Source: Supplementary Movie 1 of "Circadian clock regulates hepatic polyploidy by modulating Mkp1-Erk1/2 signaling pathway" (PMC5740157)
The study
The authors compare wild-type mice with mice lacking all three Period clock genes (Per-null), and ask whether the clock influences how hepatocytes renew themselves and how many chromosome sets they carry.

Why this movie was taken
To follow single hepatocytes through division. Primary hepatocytes from 3-week-old mice were grown on collagen-coated dishes and filmed from 24 h after seeding by wide-field phase contrast (10x/0.25 objective), with no fluorescent marker. The genotype of each filmed cell is not stated. Recordings used 10 min intervals for up to about 120 h; how the clips were cut is not stated, and no clock or scale bar is visible in the frames checked. The file appears to join several clips of different cells, each with a red text label. Red dotted lines drawn by the authors mark the boundary of the followed cell; blue arrows mark intercellular bridges. The order of clips in this file is uncertain.

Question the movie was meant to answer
How does each followed hepatocyte go through division, and how many cells and nuclei are there afterwards?

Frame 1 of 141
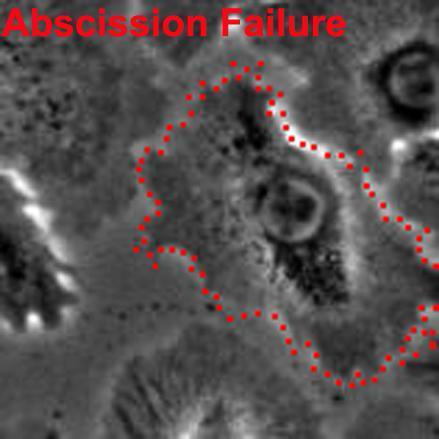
The followed cell is a hepatocyte in interphase, spread flat on collagen with a single nucleus, so it starts as a mononucleate cell. Its nuclear envelope is intact, a smooth round rim enclosing dark bodies that are probably nucleoli, and nothing has condensed into chromosomes or rounded up for mitosis. Dense granules, probably mitochondria, lysosomes and lipid droplets, crowd beside the nucleus, while thin, nearly organelle-free cytoplasm reaches out to an irregular, adherent margin. Phase contrast reports thickness and refractive index rather than DNA, so this nucleus could be diploid or already tetraploid.

In a standard division, the cell would round up, segregate its chromosomes on a spindle, constrict with an actomyosin ring, and finally cut the remaining midbody bridge by ESCRT-III-driven abscission. In young rodent liver, cytokinesis failure around weaning is known to produce binucleate tetraploid cells, which makes 3-week-old donors apt. The failure described there comes early, with no contractile ring or furrow [PMC3485502], whereas human hepatocyte organoids can furrow and then regress late [PMC11090133]. The study asks whether Period genes influence the outcome, though this cell's genotype is not given. The authors' label predicts the late kind, failure at abscission, meaning daughters that separate almost fully but stay joined and may merge again; none of this is visible yet.

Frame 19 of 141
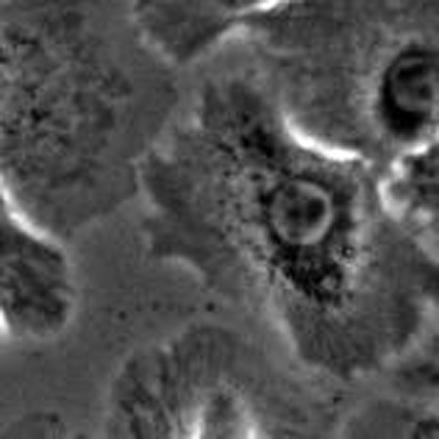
The followed hepatocyte is still in interphase. Its nucleus keeps a smooth, closed envelope around dark, probably nucleolar bodies, with no condensed chromosomes and no rounding of the cell body, so it has not visibly committed to mitosis. An intact envelope cannot separate G1, S or G2, because DNA replication leaves little trace in phase contrast.

The cytoplasm and cell edges are active, however. Granules that were packed mainly to one side now also line more of the nuclear rim, probably carried along microtubules by motor proteins. The thick border with the neighbour nearest the nucleus has become a smoother arc, and other neighbours have remodelled their margins too. This suggests ordinary actin-driven spreading and contact adjustment across the culture rather than preparation for division in this cell. The cell and its surroundings look unchanged until just before this frame, probably because the labelled opening image was held, so that stillness is not evidence of a quiet cell.

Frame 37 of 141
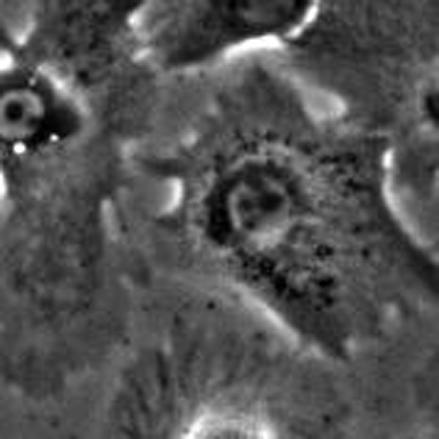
The followed hepatocyte is still in interphase or, at the latest, very early prophase, and it is repositioning its body within the sheet. The neighbour beside its nucleus blebs along their shared border and then draws back. The followed cell's granular cytoplasm moves into that side, probably behind a new actin-driven lamella.

At the opposite end, the broad thin lamella narrows into a pointed tail with a thick edge, as expected if adhesions there are lost while actomyosin pulls the margin in. By the end, this polarised shape has relaxed. The nucleus shifts away from the tail, and granules that were packed around it scatter through the wider cytoplasm, probably through microtubule motors and flow.

The nuclear rim, crisp until just before this frame, now looks blurred and partly broken. This could be the start of chromatin condensation, or just a tilt or focus change. The dark, probably nucleolar bodies persist and the cell has not rounded, so mitotic entry is not established.

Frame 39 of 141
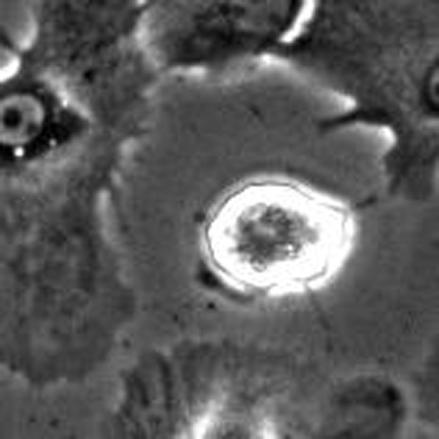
The hepatocyte has rounded up, most likely for mitosis, and the last step was abrupt, although its margin was already letting go. One frame earlier it was still spread with granules in flat cytoplasm, but its edges had drawn into concave arcs and bare gaps had opened beside the neighbours. Its nuclear rim was sharp and closed, so the earlier blurring was more likely a focus or tilt effect. Inside it, the separate nucleolar bodies had given way to a single broad dark mass, as would fit nucleolar breakdown and chromatin condensation in late prophase, though focus could contribute.

Now the cell is a compact, thick body, and its phase halo is intense enough to hide the cell's interior. In mitotic cells generally, Cdk1 activity loosens focal adhesions while RhoA-driven cortical actomyosin and osmotic pressure raise the cell into a ball, giving the spindle room. Thin strands left on the vacated, smooth area are probably retraction fibres, which would preserve some anchorage for respreading.

The mottled dark core probably mixes chromosomes with crowded organelles, but no metaphase plate or separated chromosome sets can be resolved. A dying cell could round too, though no vigorous blebbing is visible; chromosome segregation or furrowing would settle it.

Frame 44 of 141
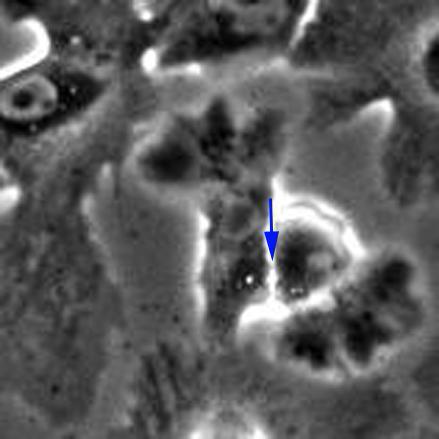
The hepatocyte has divided and is respreading as two daughters, which rules out the dying-cell alternative. It first tightened into a near-perfect sphere and held that shape, with a small notch in its edge just before a cleft split it into two lobes. Anaphase probably fell around then, although the chromosomes were never resolved. The cleft implies a RhoA-driven actomyosin ring at the cell equator.

Blebs and dark, thin lamellae burst out away from the cleft, first mostly from one daughter and then from both. This fits relaxation of the polar cortex and Rac-driven readhesion as mitotic Cdk1 activity falls. The slower daughter still has a thick, bright outer edge.

The daughters now meet at a narrow, bright border, where the authors' arrow marks an intercellular bridge. Ingression therefore looks nearly complete, but abscission does not. A pale, round body in one daughter and a fainter one in the other are probably re-forming nuclei.

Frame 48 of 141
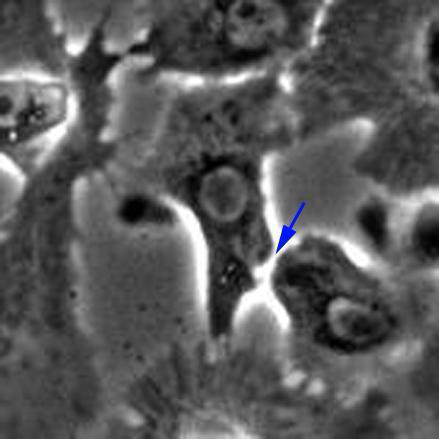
The daughters are leaving mitosis as two mononucleate cells and pulling apart, yet they remain joined at the bridge. Each now has one smooth-rimmed nucleus, confirming that the pale bodies noted earlier were re-forming nuclei. The nucleus in the daughter that spread first has visibly enlarged, as expected when a rebuilt envelope imports protein and chromatin decondenses. The other daughter's nucleus has moved away from the bridge.

The dark lobes at the outer margins spread, then mostly fade into flat cytoplasm, so polar blebbing is giving way to adherent lamellae, probably built by Rac-driven actin. One fresh dark lobe on the first-spread daughter shows its edge is still active.

Their long shared border has shrunk to a short neck with gaps on both sides. Traction from opposed spreading probably stretches it, and tension there is known to influence abscission timing. The phase halo hides whether cytoplasm is continuous, so this could be normal late cytokinesis; failure is not yet visible.

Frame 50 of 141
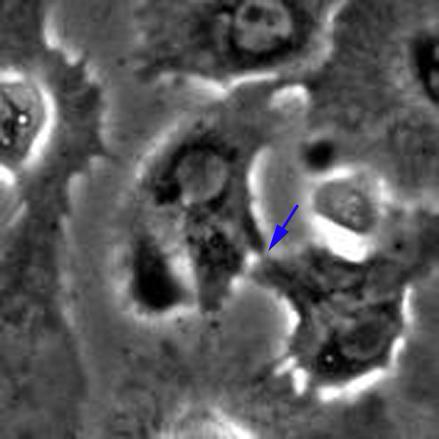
The daughters remain joined, each with one nucleus, even though their nuclei have moved further apart, so the bridge is holding while the cells pull away from each other. The thick, bright neck breaks up into beads, then thins to a small bright knot with dark, granular cytoplasm tapering toward it from the second daughter. The knot could be a midbody, the dense microtubule and ESCRT-rich remnant of the spindle, but phase contrast cannot identify it. Nor can it tell an open channel from severed cells still touching. The weaker halo suggests flattening at the junction, and the cells look no closer to separating.

The first daughter loses much of its steep lateral edge as cytoplasm spreads there, while a dark lobe beside it enlarges, probably a protrusion of its cortex. The second daughter elongates away from the bridge, but its far margin thickens into a bright rim, suggesting that spreading there has stalled or partly retracted. Both nuclear rims have softened, probably through flattening or a focus change; renewed envelope breakdown is unlikely so soon after mitosis.

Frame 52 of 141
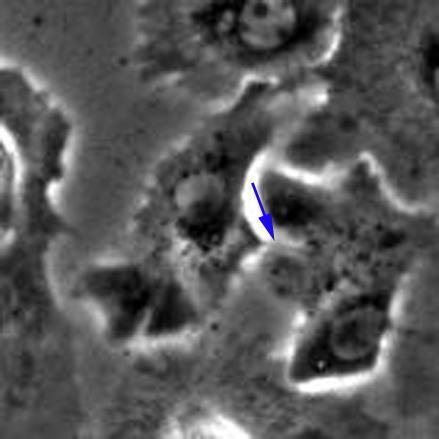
The daughters are no longer pulling apart: the second now spreads back around the bridge while the connection holds, and the nuclei, so far moving away from each other, come about a tenth closer. A thick, rounded lobe beside the second daughter flattens, and granular cytoplasm and a dark protrusion take its place, closing much of the gap on that side to a bright crescent. The lobe could have belonged to a neighbour, but the granular sheet now looks continuous with the second daughter. Across the bridge, a thin lamella also advances into the opposite gap.

The pointed, tapered junction becomes broader and flatter, probably because the bridge is under less tension. In HeLa cells such a release lets ESCRT-III assemble and is followed by cutting within 10-15 min [PMC9730121], so slackening here need not favour re-fusion. No separation follows within these frames, but overlapping, already severed cells would look similar, so neither a cut nor regression of the bridge is shown.

The first daughter's dark lobe rounds up, then fans into a broad, two-part protrusion. The second's far margin stays thick, supporting stalled spreading there. Each daughter still has one nucleus.

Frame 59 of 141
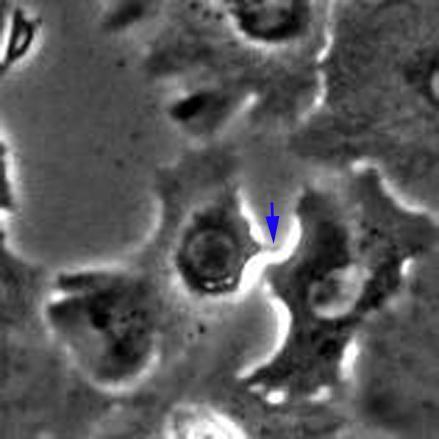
The daughters have narrowed their junction back to a slender bridge, so the earlier broadening was temporary and did not become re-fusion. Gaps reopen on both sides, and the first daughter contracts around its nucleus, probably by actomyosin tension as peripheral adhesions release. It draws out a thin process that still reaches the second daughter. In the last frame a bright halo crosses the contact, hiding whether the thread is continuous or cut; abscission is not shown.

The second daughter's stalled far margin breaks into small bright spots as it flattens, and a curved edge forms below the bridge. Despite the thinner bridge, the two nuclei move closer together as the cell bodies are repositioned. That could precede reunion, but each cell still has one nucleus.

The dark two-part lobe I assigned to the first daughter now lies apart as a granular, rounded body, so it may belong to a neighbour.

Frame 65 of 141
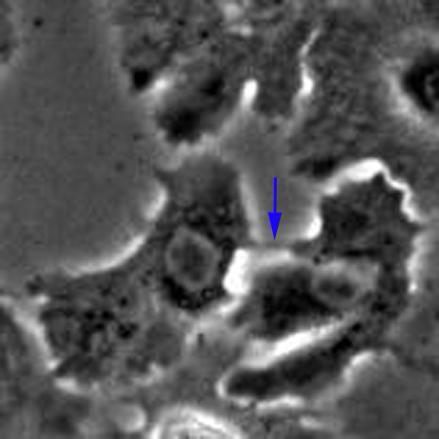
The daughters stay connected by a thread while both spread again, so cytokinesis is still unfinished and they have not re-fused. A thin grey strand now spans the gap at the arrow, making the bridge easier to trace than when halo covered it, although phase contrast cannot prove an open channel.

Just below the bridge, the second daughter pushes out a small, dark, rounded protrusion. It begins like a bleb, lengthens, then fans into a broad lobe toward its sister, probably as actin polymerises behind the advancing membrane. The bright space between this lobe and the bridge still marks a gap. Its lower margin becomes a separate elongated arm.

The first daughter relaxes from its contracted shape: its surrounding halo weakens, granules disperse and its nuclear outline becomes angular, consistent with flattening. The nearby granular body spreads and now looks continuous with it, reviving my original assignment of that lobe to this daughter, though overlap remains possible. Each daughter keeps one nucleus, and the nuclei move slightly apart again, giving no sign of reunion.

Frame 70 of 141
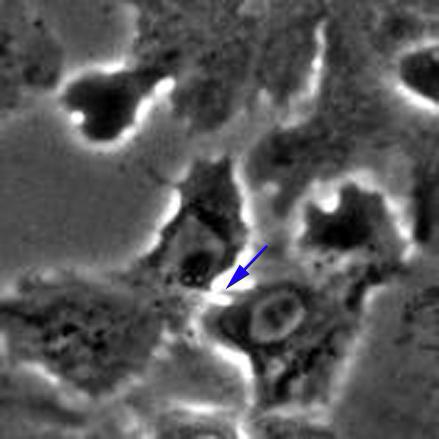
The second daughter has moved its nucleus and cell body toward its sister, shortening the distance between the nuclei by roughly a third, while both remain mononucleate. Its nucleus first slides into the lobe beside the bridge. The lobe then briefly thickens against the first daughter, with a halo that blurs the nucleus, before flattening to reveal a smooth envelope around two dark, probable nucleoli. This looks like an actomyosin contraction followed by respreading, with the nucleus pulled forward by cytoskeletal forces. The cleft between lobe and lower arm closes as they become one sheet, and the upper lamella shrinks to a dark, scalloped patch.

The bridge strand loses definition as the gap above it fills, partly with a dark protrusion probably from a neighbour, and the arrow moves to a short, bright contact between the cell bodies. Closer nuclei make reunion more plausible, but the persistent bright border gives no evidence of merged cytoplasm. The first daughter narrows around its angular nucleus, probably under tension.

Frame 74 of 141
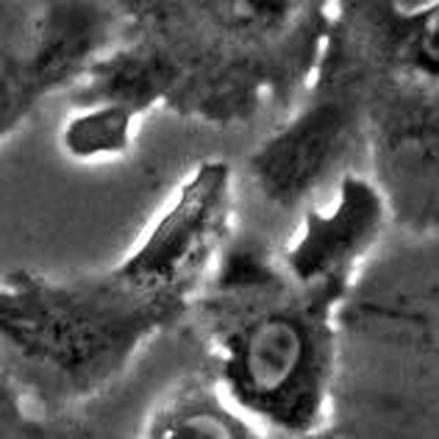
The second daughter draws its nucleus and granular cytoplasm back from its sister, partly reversing the earlier approach, while the contact between the cells flattens. Its nucleus turns steadily upright but keeps a smooth envelope around two dark, probable nucleoli. The lobe facing the sister rounds, broadens and points at the junction again. In the last frame it gives way to thin grey cytoplasm, with a new dark patch beside the contact, probably a protrusion.

The bright border between the daughters breaks up over the same step. That could be the start of fusion, but overlapping thin lamellae would also lose their halo, so merged cytoplasm is not shown.

The first daughter narrows into a taut strip with a straight outer edge. Fine streaks parallel to that edge are probably actin stress fibres or membrane folds under tension, while granules collect on the sister-facing side. Its nucleus is no longer resolvable, most likely hidden by this compression, so only the second daughter can still be confirmed as mononucleate.

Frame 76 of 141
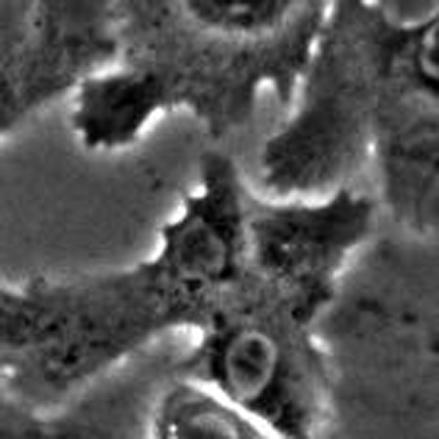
The daughters now appear to be merging again, the strongest sign so far that cytokinesis is failing at the bridge. The bright border between them disappears first, along with the wedge-shaped gap beside the contact. Mottled, granular cytoplasm then spans the former junction and broadens, as expected if an uncut bridge widens and its membrane regresses. A short pale seam persists between the upper lobes, so any merger is incomplete, and closely overlapped thin cells remain an alternative because no tracer shows cytoplasmic exchange.

The first daughter relaxes from its taut strip: its straight outer edge becomes scalloped, probably as small protrusions push out when tension drops, and its single, angular nucleus reappears. Its earlier disappearance was therefore concealment, not loss. The second daughter's nucleus stays smooth, with two dark, probable nucleoli. The nuclei remain well separated and distinct, so the likely product is one binucleate hepatocyte, with chromosome sets doubled per cell but not per nucleus.

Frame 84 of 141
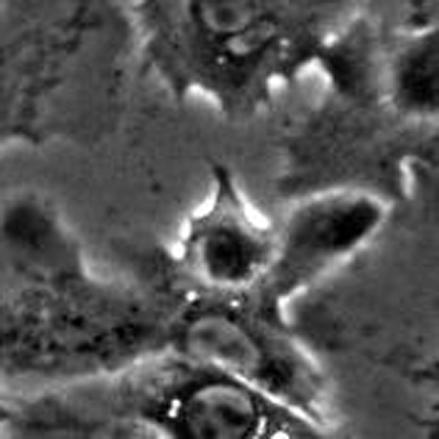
The first daughter contracts into a compact, thick body while the second daughter's nucleus moves toward it, cutting the distance between the nuclei by about a third, so the sisters draw closer without a completed merger. Granular cytoplasm keeps spanning the former junction through most of the interval and the bright seam does not return, which supports bridge regression. The first daughter pulls in its flanks and leaves a tapering tail, probably as actomyosin shortens the cell against a few remaining adhesions.

As it contracts, a separate dark lobe bursts from the pair's outer flank and lengthens within a few frames, probably a pressure-driven bleb or new lamella; which sister owns it is unclear. A smaller dark mass swells beside the first nucleus, then overlies or encloses it. By the last frame a halo rings this mass and hides the nucleus, as compression did before. That halo could be a renewed border or just thickness. Bright granules gather beneath it, probably lipid droplets; early death of this daughter is possible, but no fragmentation is visible.

The second daughter's nucleus tilts and lies along the border with the neighbour below, its envelope still closed and its nucleoli fainter. Two nuclei in shared cytoplasm remains likely, but only one nucleus is now clear.

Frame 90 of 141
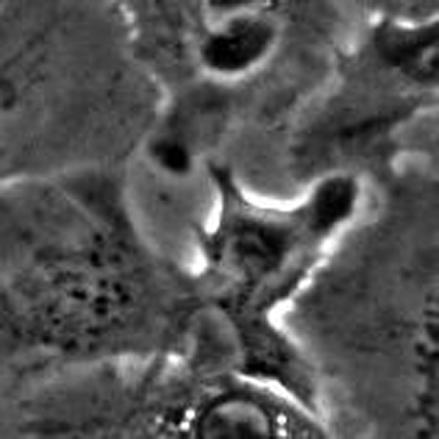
The first daughter relaxes from its compact state and flattens back toward its sister, which favours reunion, though fusion is still unproven. The halo under its dark body first sharpens into a bright band, then breaks up over the last few frames, leaving mottled cytoplasm continuous with the second daughter's granular region. Because it fades as the body flattens, that halo was probably mostly thickness rather than a restored border. Overlap of separate thin cells remains possible.

A curved rim shows intermittently inside the dark body and is probably the first daughter's hidden nucleus. With respreading and no fragmentation, early death is less likely. The adjoining dark lobe thins and shrinks to a knob as a concave edge forms between it and the body, suggesting tension between remaining adhesions.

The second daughter's nucleus turns upright again, its nucleoli fading in the last frame, probably through focus or tilt. Neighbours spread to enclose much of the bare substrate beside the pair. Only one nucleus is clear, so two nuclei in one cell remains an inference.

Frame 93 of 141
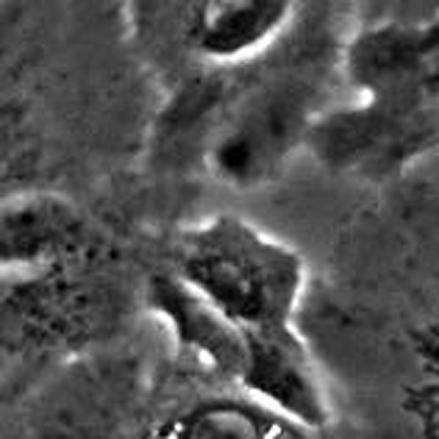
The two daughters now bring their nuclei together inside what looks like one cell outline, the strongest evidence yet for reunion. The first daughter's hidden nucleus emerges from the thinning dark body as a round, closed envelope with dark, probable nucleoli, confirming my earlier inference. It then moves toward its sister, roughly halving their separation. Meanwhile this daughter loses its side lobe and then withdraws its tapering process, so adhesions there probably release while actomyosin pulls the body in. With two nuclei this close, microtubules and dynein may also be drawing them together, but that is a guess.

A continuous outer edge runs along one flank past both nuclei, with granular cytoplasm between them, as expected for a binucleate hepatocyte. However, a short bright bar between the nuclei lengthens along the second, which has become elongated and tilted. It could be a residual or renewed membrane border, or a halo from a fold or the crowded nucleus, so complete fusion is not proven. The nuclei stay distinct, with no sign of nuclear fusion.

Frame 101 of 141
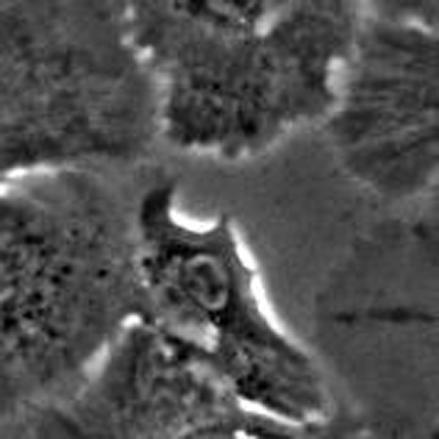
The daughters now look like one binucleate hepatocyte, supporting cytokinesis failure by regression of the bridge. The bright bar between their nuclei first intensifies as the first daughter's nucleus is squeezed into an ellipse, then vanishes within a couple of frames. The two nuclei then lie side by side with granular cytoplasm around them and no resolved border between. That sequence suggests the bar was mostly a halo from crowded, steep surfaces, or a last membrane fold that flattened. A border too thin to give a halo, with overlapping cells, still cannot be excluded.

Their side-by-side position fits centrosome and dynein-based gathering, though crowding by neighbours could do it too. The first nucleus keeps a sharp envelope and dark, probable nucleoli. The second, a paler oval, becomes harder to resolve by the end, probably through tilt or overlap; nuclear fusion is not shown.

The shared outer flank straightens from a kinked edge into a taut, slightly concave margin, while a dark protrusion grows at one end. This suggests cortical tension between adhesions across a common body.

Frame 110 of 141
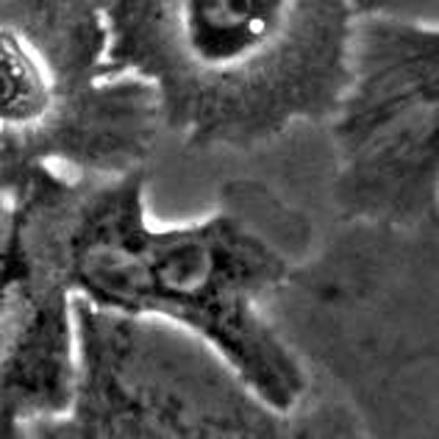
The reunited daughters now behave as one binucleate hepatocyte, and both nuclei can be counted again. The second nucleus, which I had found hard to resolve, turns and flattens from a pale wedge into an oval with a closed, creased envelope, beside the rounder first nucleus. The bright bar returns along its edge partway through and then vanishes, which favours a halo from a steep nuclear surface or fold over a persisting membrane. Granular cytoplasm surrounds both nuclei, although a very thin border still cannot be excluded.

The common body also respreads. Its taut outer flank buckles inward, dark protrusions break out along its lower half, and within a few frames that halo is replaced by flat cytoplasm. A thin, smooth lobe then covers part of the bare substrate, probably an actin-driven lamella from this cell, although a neighbour could contribute. Falling cortical tension would explain both the spreading and the rounder first nucleus. The nuclei remain separate, so ploidy has doubled per cell, without nuclear fusion.

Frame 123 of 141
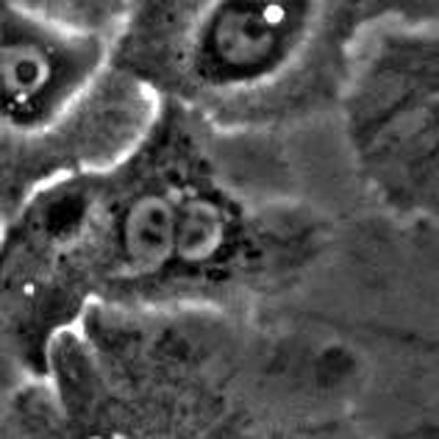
The reunited hepatocyte is settling into a flat, stable binucleate state, with its two nuclei now pressed together. Both envelopes sharpen as the cell thins, each enclosing dark, probable nucleoli. No bright border returns between them, and one ring of dark granules surrounds the pair, the clearest support yet for shared cytoplasm. Pale vesicles gather over the cleft between the nuclei, perhaps around a common centrosome region.

The second nucleus is drawn into a teardrop with its tail pointing away from its sister. Its main body then becomes oval again as the pair shifts together, but a pale tail still trails beneath it. This suggests a cytoskeletal pull on a deformable nucleus, though the tail could partly be a cytoplasmic fold.

The remaining bare patch beside the cell fills, and its long lower arm loses its steep edge. Granular cytoplasm then advances between neighbours, one of which acquires a rounded, thick margin, probably by local retraction. Two distinct, similar-sized nuclei fit cytokinesis failure without nuclear fusion; DNA content remains unmeasured.

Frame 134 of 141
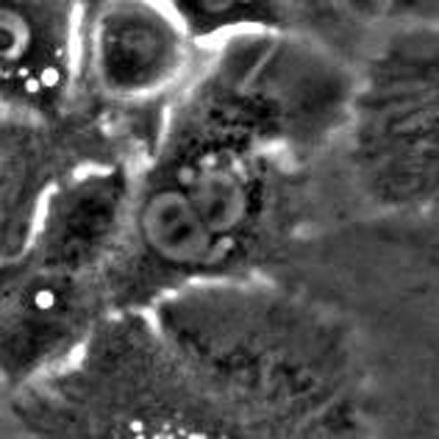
The binucleate hepatocyte holds its two nuclei together as one unit while its cytoplasm becomes motile again, so the state I called stable applies to the nuclei, not to the cell's shape. The pair stays in contact and turns as it shifts, with each envelope closed around dark, probable nucleoli and no border returning between them. Turning together fits shared cytoplasm and a common cytoskeletal cage, though crowding could also couple them.

The second nucleus's tail shortens to a pale knob beneath the cleft, then lies there as a small elongated body, which favours a fold or vesicle over stretched nucleus.

The neighbour above pulls back behind a thick, bright edge and later looks compact and rounded. Soon afterwards a dark protrusion appears beside the exposed substrate and quickly broadens into a lobe, apparently from the followed cell. Granules then crowd toward its base. Loss of contact probably released local Rac-driven actin assembly.

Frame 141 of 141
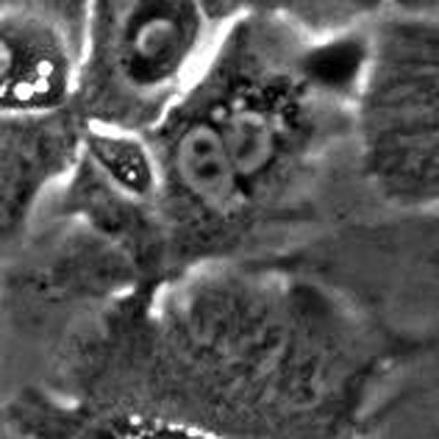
The followed hepatocyte ends as one binucleate cell, answering the movie's question: one cell divided into two daughters, which reunited without fusing their nuclei. The paired nuclei move together toward the recently extended lobe, with no border reappearing between them. Dark granules stay crowded ahead of them, fitting a shared cytoskeletal cage. The lobe flattens within a few frames, probably as adhesions form, and a new dark protrusion appears near its far corner only in the last frame.

The second nucleus lengthens and tapers toward the pale knob, so my preference for a separate fold or vesicle is weakened; a nuclear extension is again possible.

The droplet-bearing neighbour beside the nuclei shrinks abruptly into a small, steep-edged body, probably by contraction, though early death is possible. Flat cytoplasm occupies much of its vacated area, although its owner is unclear.

If segregation was equal, reunion doubled chromosome sets per cell but not per nucleus. This movie measures neither DNA content nor cytoplasmic continuity, and with genotype unknown, it cannot link the failure to Period loss.

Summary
A hepatocyte normally ends division by closing an actomyosin ring and cutting the remaining bridge; here the cut apparently failed. Times assume 10 min per frame; the opening image is held through frame 16, so real time starts there, and undeclared cuts would change the rest. The mononucleate cell stayed spread, began to loosen its margin at frame 38 and rounded at frame 39. A cleft showed by frame 42, about 30 min later, and by frame 48 each daughter had one re-formed nucleus. The daughters crawled apart until frame 50, when their nuclei were roughly five nuclear diameters apart, then drew together unevenly as each spread and contracted, probably through actin protrusion and actomyosin tension. The authors mark the bridge from frame 44 through frame 70, over 4 h. By frame 76 the bright border had gone and granular cytoplasm spanned the junction. Contraction and halo then obscured the merger until frame 93, when the nuclei came close together. From about frame 95, nearly 9 h after the cleft, they lay side by side. Through frame 141, more than 7 h longer, they stayed paired without fusing while the cell respread and sent out lobes.

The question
The movie answers clearly on nuclear number and partly on mechanism, for the one cell followed here. One mononucleate hepatocyte (frame 1) became two mononucleate daughters (frame 48), still touching at frame 70, and ended as what looks like one binucleate cell: frame 93 shows the approach, and frames 95 to 141 show two nuclei with no lasting border. Bridge regression fits best and agrees with the authors' label, but neither an open channel nor cytoplasmic exchange was shown, so re-fusion after cutting or thin overlap remains possible. The clear furrow separates this cell from the failure usually described in young rodent liver, where no cleavage ring forms [PMC3485502], and resembles late regression in human hepatocyte organoids [PMC11090133]. DNA content was unmeasured and chromosomes were unresolved. With genotype unstated, Period loss cannot be judged.

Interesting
1. The daughters stopped pulling apart after frame 50, yet no separation was seen. In HeLa cells, release of bridge tension is followed by cutting within 10-15 min [PMC9730121], so this bridge may have lacked a working cutting machinery rather than been held by tension. Border loss at frame 76 also coincided with relaxation of the first daughter. Confidence is low: this is one cell, tension was not measured, and flattening also weakens halos. Test with traction force microscopy, an ESCRT-III reporter, and photoactivated GFP to time cytoplasmic continuity.

2. The nuclei paired and later turned and moved together (frames 95 to 141), with dark granules around or beside them. A shared centrosome and dynein cage could hold them, but crowding could too. Pairing is not universal: in the paper's Supplementary Movie 2, the two nuclei left by abscission failure sit almost two nuclear diameters apart when the cell is next outlined. The pairing here is clear; the mechanism is a guess. Test by imaging centrosomes and microtubules while inhibiting dynein.

3. The second daughter's nucleus grew a tail from about frame 116 and still tapered toward a pale knob at frame 141. This could be a cytoplasmic fold, or a nuclear extension left by trapped chromatin; chromatin bridges are known to delay abscission in other cells [PMC8699595]. Confidence is low, since the tail appeared long after the cleft. Test with histone H2B and nuclear envelope reporters filmed from anaphase, plus Aurora B inhibition.

